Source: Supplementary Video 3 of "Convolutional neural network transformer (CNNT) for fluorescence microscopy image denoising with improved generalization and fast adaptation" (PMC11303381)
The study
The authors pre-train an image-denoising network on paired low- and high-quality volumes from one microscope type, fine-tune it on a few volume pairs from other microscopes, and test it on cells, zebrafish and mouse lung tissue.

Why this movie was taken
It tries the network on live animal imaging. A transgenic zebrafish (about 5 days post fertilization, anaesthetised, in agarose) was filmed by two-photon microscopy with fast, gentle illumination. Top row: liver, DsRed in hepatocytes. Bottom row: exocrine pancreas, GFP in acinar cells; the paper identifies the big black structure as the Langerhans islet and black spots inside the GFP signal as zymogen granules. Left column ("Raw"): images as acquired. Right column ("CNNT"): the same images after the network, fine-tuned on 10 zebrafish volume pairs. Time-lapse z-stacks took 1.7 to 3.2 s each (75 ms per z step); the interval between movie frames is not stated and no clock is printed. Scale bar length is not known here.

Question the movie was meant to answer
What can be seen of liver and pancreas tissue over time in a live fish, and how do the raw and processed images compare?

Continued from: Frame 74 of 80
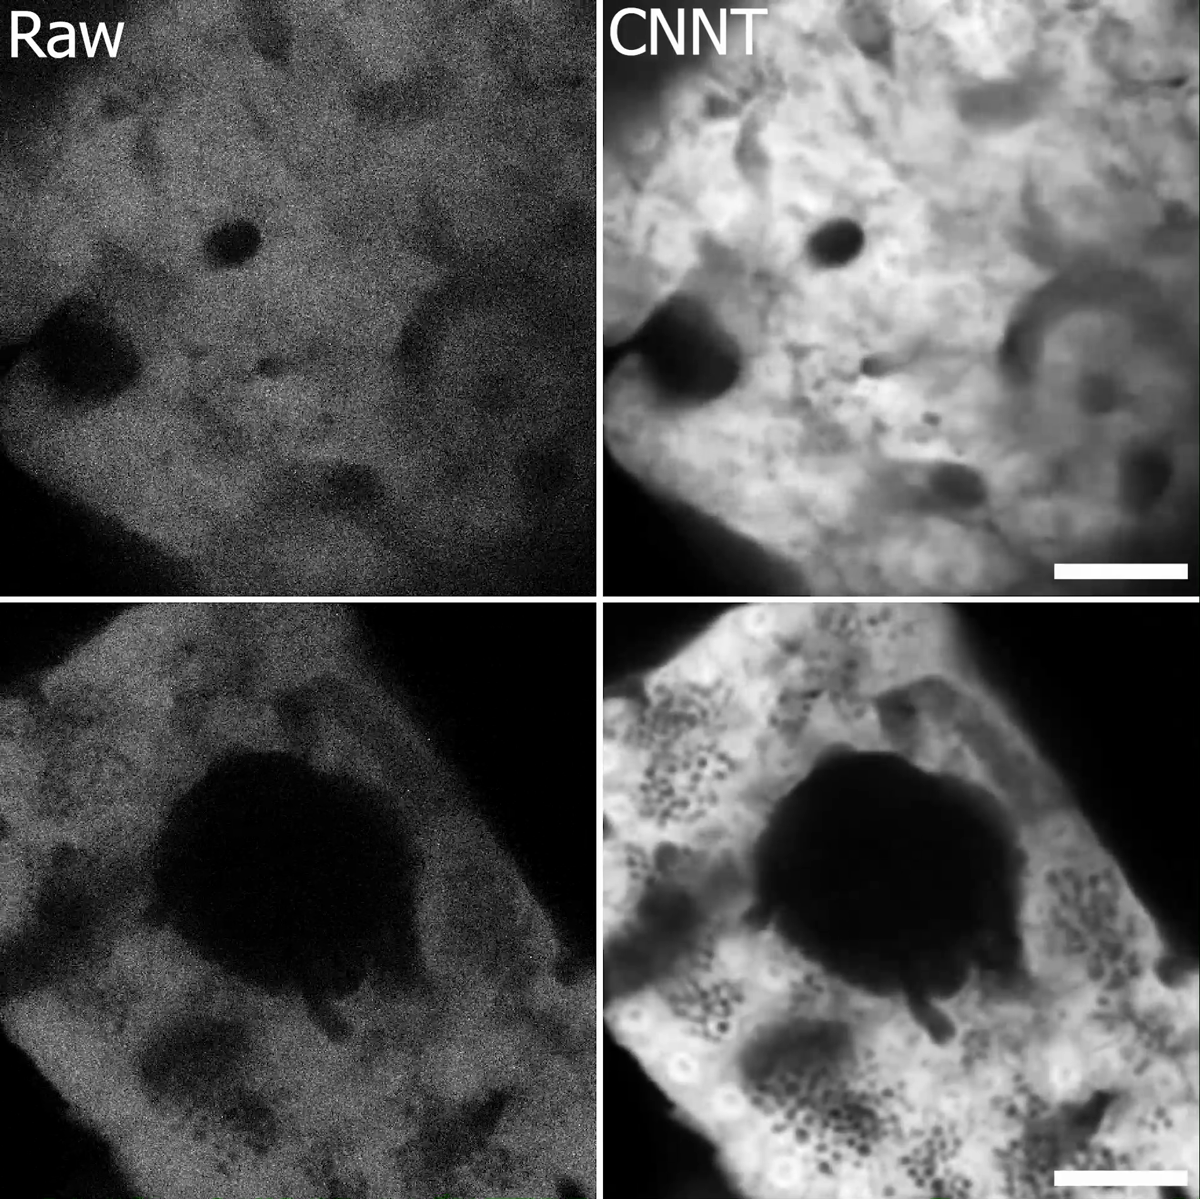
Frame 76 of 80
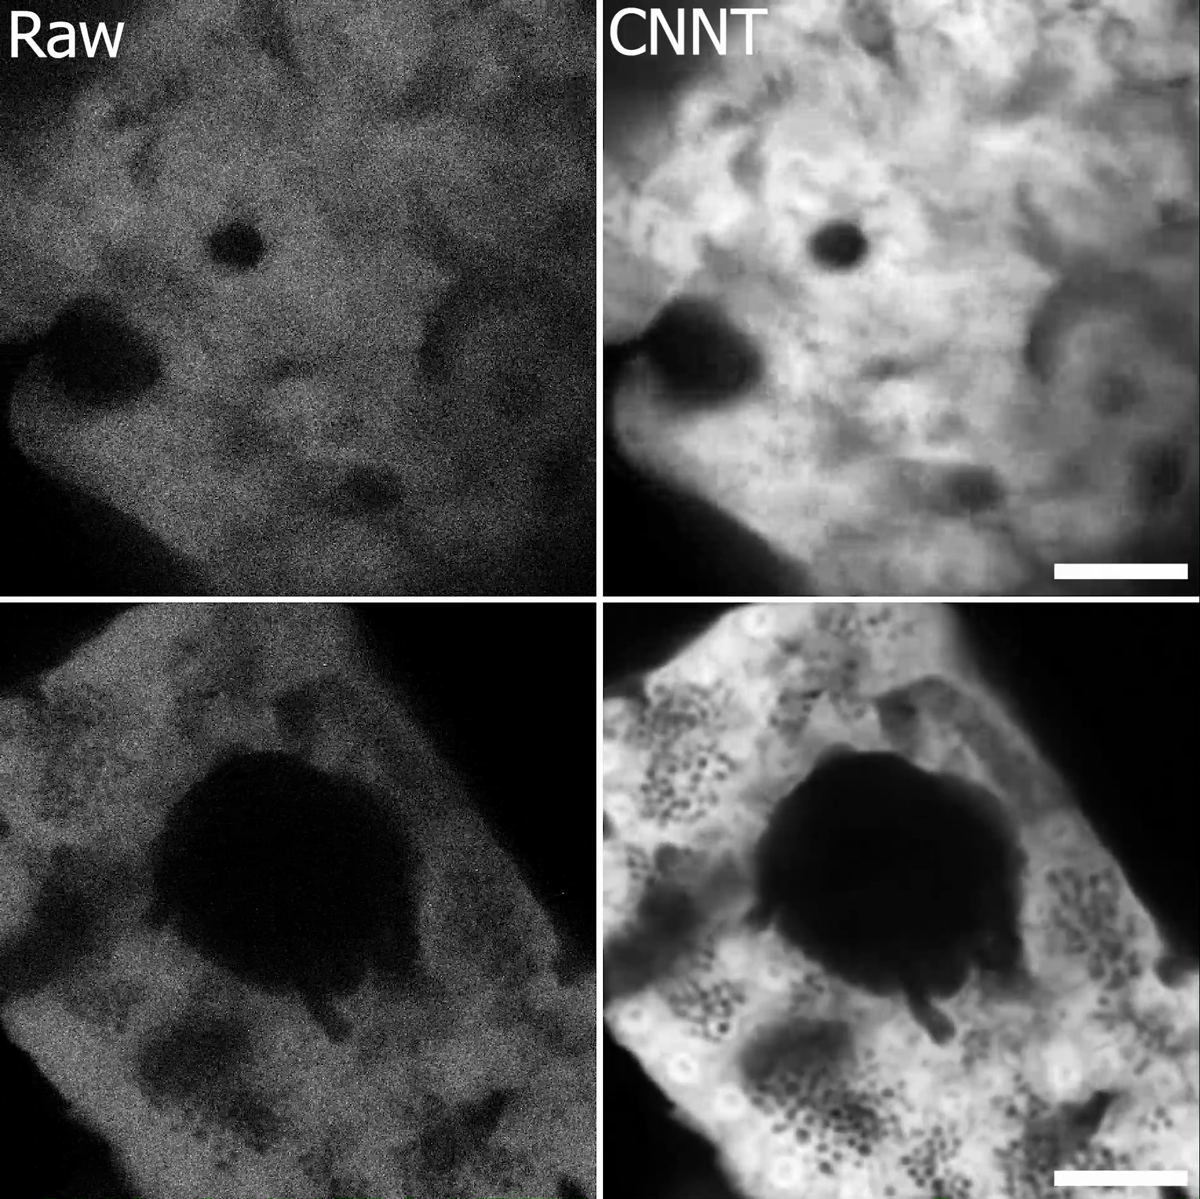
The liver is jolted much harder than in any earlier excursion. The first frame shows its ordinary rocking, with the oval space rounder, the edge space bulging and the margin drawn inward as before. In the next, the edge space, the deeper gap and the broad curved space are thrown sideways, by up to about a third of the oval's length, and the liver's corner looks rounded. The raw images confirm it. Bands of tissue across the whole liver are displaced together, strongly in some, hardly at all at the level of the oval, and with the direction briefly reversed nearby. That pattern is probably a quick sideways shake recorded line by line, as the liver swung within a single plane of about 75 ms, rather than a true bend. Movement that fast fits a body twitch or another sudden jerk better than a gut contraction, since larval gut waves recur only about one to two times a minute [PMC8821699], but the source is not visible. Detail and fine dots among the hepatocytes fade through motion or depth change, so they do not show loss of vesicles.

In the pancreas, the islet and the acinar cells' granule clusters stay still. Either the liver's jolt was local or the glands were filmed separately.

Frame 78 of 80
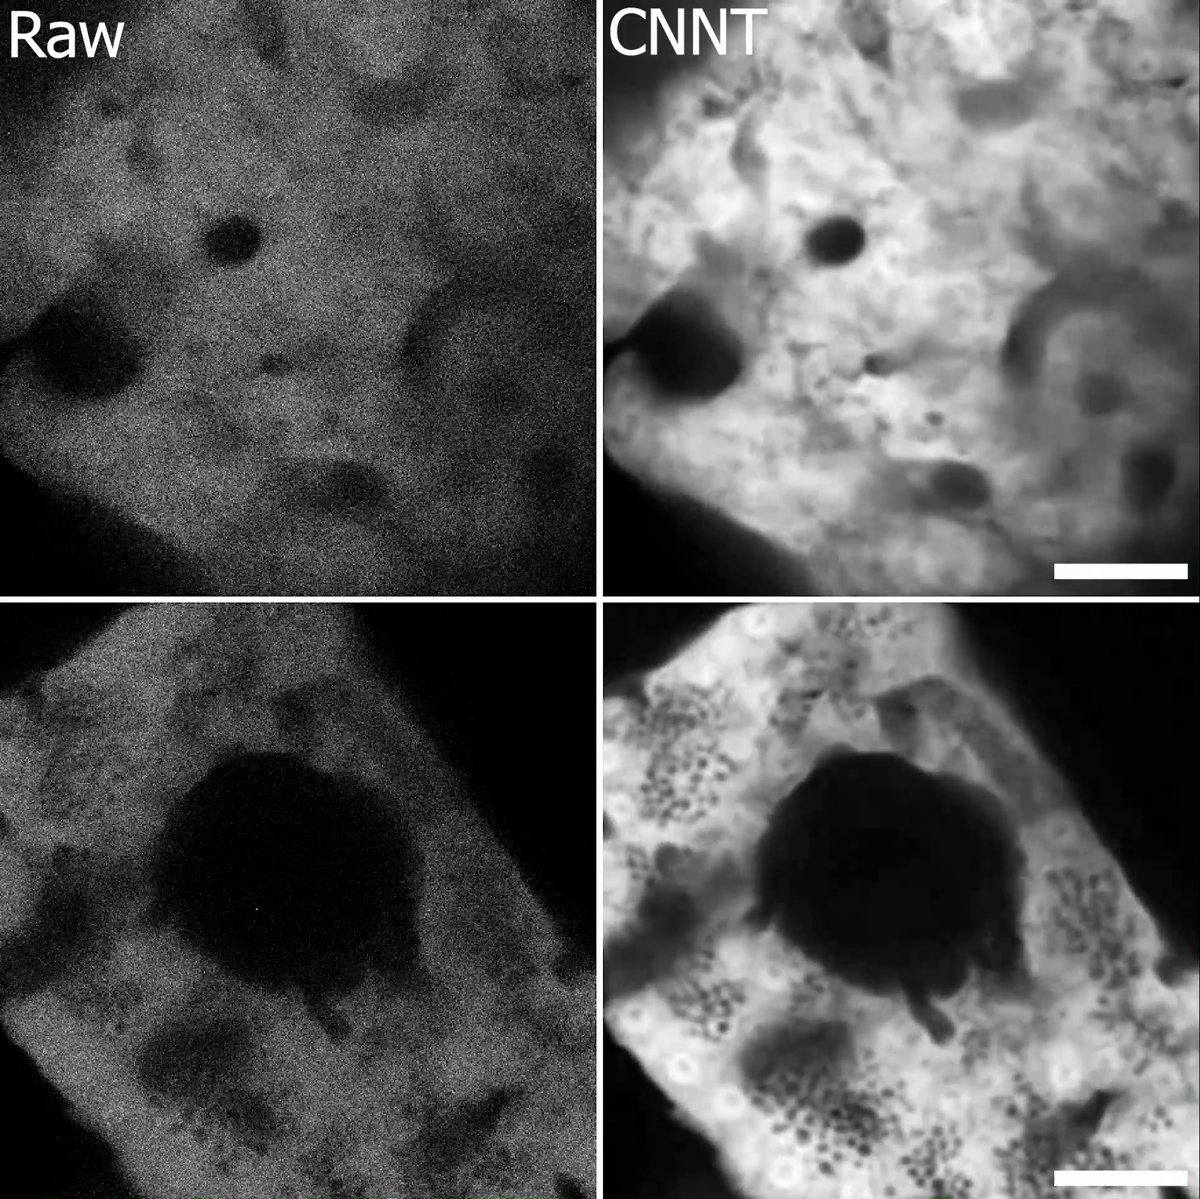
The liver is back from its strongest displacement by the next recorded volume, so the jolt was brief and reversible. The displaced state was recorded only once, since the frame that seems to hold it repeats the same volume. Then the edge space, deeper gap and broad curved space all move back toward the nearby margin, which loses its rounded corner, in the raw images too. The same bands of tissue that were thrown furthest return furthest, and the oval space, hardly shifted sideways, tilts again. This is what a shake captured line by line would leave behind, so the rounded corner need not mean the parenchyma bent.

The faint broad space and the fine dots among the hepatocytes return too, as expected if motion or a depth shift had hidden them; hepatocytes could hardly rebuild vesicles in the same places so fast. A body twitch is a plausible cause and a slow gut contraction less so, but the source is unseen.

In the pancreas, the islet and the acinar cells' granule clusters again stay still, with no visible secretion.

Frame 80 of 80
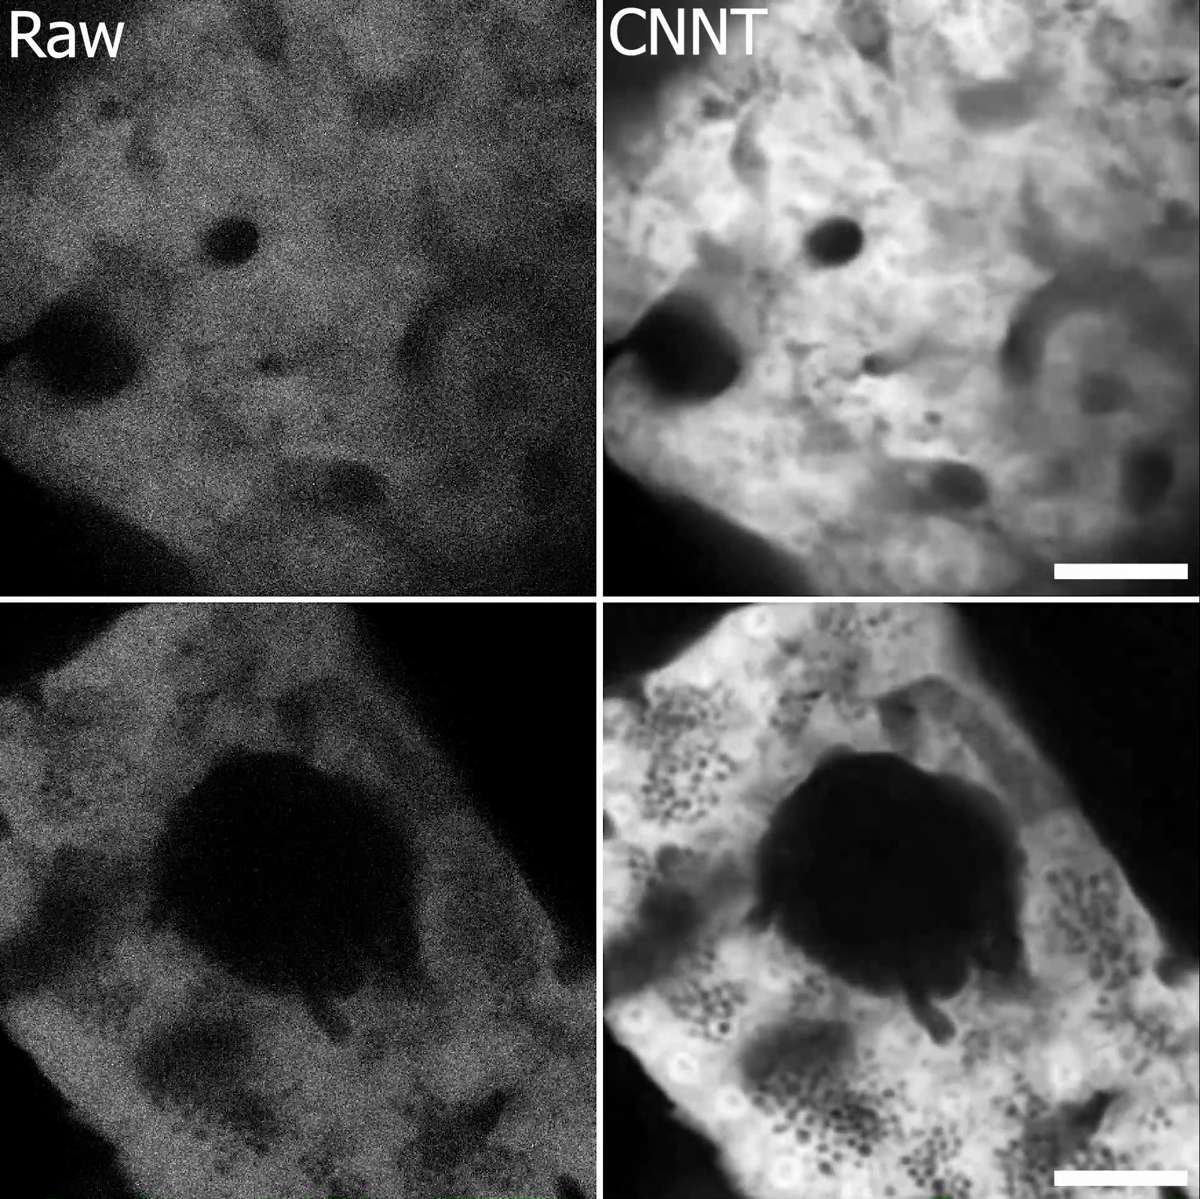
The liver returns to its ordinary small rocking after the jolt. The oval space tilts a little more for one frame and then partly returns, and the edge space and liver margin move slightly in and out with it, in the raw images too. The fine dots among the hepatocytes remain in view, so the jolt left no visible lasting deformation.

In the pancreas, the islet and its extension hold their place and acinar cells keep their zymogen granules in the same clusters. The gland has drifted to almost exactly the plane of frame 1, notch included, and the raw DsRed signal in the liver has faded to nearly its level there. Frame 1 therefore looks like the next moment after this one: the movie probably starts partway through the recording, and its real beginning is the jump at frame 31. Read in that order, the notch deepens and the DsRed fades steadily in one direction, so the pancreas did not spring back over the movie; its depth or position drifted. The faster motions are passive and reversible, perhaps from heartbeat, gut or body movement, with possible vessel pulsing. Secretion and blood flow were never directly visible; single-granule release could still have been missed.

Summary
Hepatocytes fill the larval liver with DsRed, interrupted by unlabelled spaces that are probably vessels. In the pancreas, GFP-filled acinar cells surround the GFP-negative islet and hold zymogen granules in tight clusters, ready for secretion. No clock is printed, so times are frame numbers; every fifth frame repeats the one before.

The liver rocked almost volume by volume. Its oval space rounded, the edge space bulged and the nearby margin drew inward, for example at frames 11, 24, 39 and 68, then all recovered. At frame 76 a single volume caught a much stronger jolt, gone by frame 78. The pancreas swung as a whole toward its nearest margin and back, near frames 18, 24, 28, 33, 39, 44 and 50, by about 1 to 2% of the islet's width, then quietened.

At frame 31 both glands jumped and the DsRed brightened by about 7%. The movie probably begins partway through the recording: frames 31 to 80 followed by 1 to 30 give one smooth course, with DsRed fading and the notch in the pancreatic margin steadily deepening. The match between frames 80 and 1 is therefore continuity, not elastic return. The fast motions were reversible, but the pancreas also drifted slowly. No granule cluster visibly emptied.

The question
The movie answers partly. In the raw images, the liver spaces, islet, finger-like extension and larger tissue motions can already be followed (frames 1, 39, 76 and 78). After CNNT, single zymogen granules, probable nuclei and fine hepatocyte dots become far clearer (frames 1 and 80). Motions match in size in both versions, so the network did not invent them. This movie has no high-quality reference, but in the paper's Supplementary Video 2 fine pancreatic detail after CNNT resembles the reference more closely than the raw images do. Granule clarity still varies, mainly as the gland moves (frames 28, 39 and 50). Blood flow and secretion are not directly visible, and the interval between volumes is unknown.

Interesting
First, the two glands moved to different rhythms: the liver reversed about every second volume, the pancreas swung about every four or five. If stacks followed each other without gaps, the pancreatic swing would last roughly 7 to 16 s, faster than published larval gut waves of about one to two per minute [PMC8821699, PMC11708011]; a heartbeat near three per second [PMC11413934], sampled too slowly, could mimic either rhythm. I am confident of the rhythms, not their cause. Filming one plane fast, with heart and gut recorded, would test it.

Second, the jolt at frame 76 displaced bands of liver by different amounts, as if the tissue shook within one plane of about 75 ms. That points to a twitch or sudden jerk more than a gut contraction. I am fairly sure it was fast and unsure of its source. Line-by-line timing and a view of the body wall would settle it.

Third, fine dots among hepatocytes often faded during excursions and returned on recoil. They may be lipid droplets moving through the focal plane; bile canaliculi are an alternative. A lipid dye, a canalicular marker and tracking through full stacks would separate these. The band of weak GFP near the islet and the islet's extension also persist, but whether they are vessel, duct or non-acinar tissue is a guess.

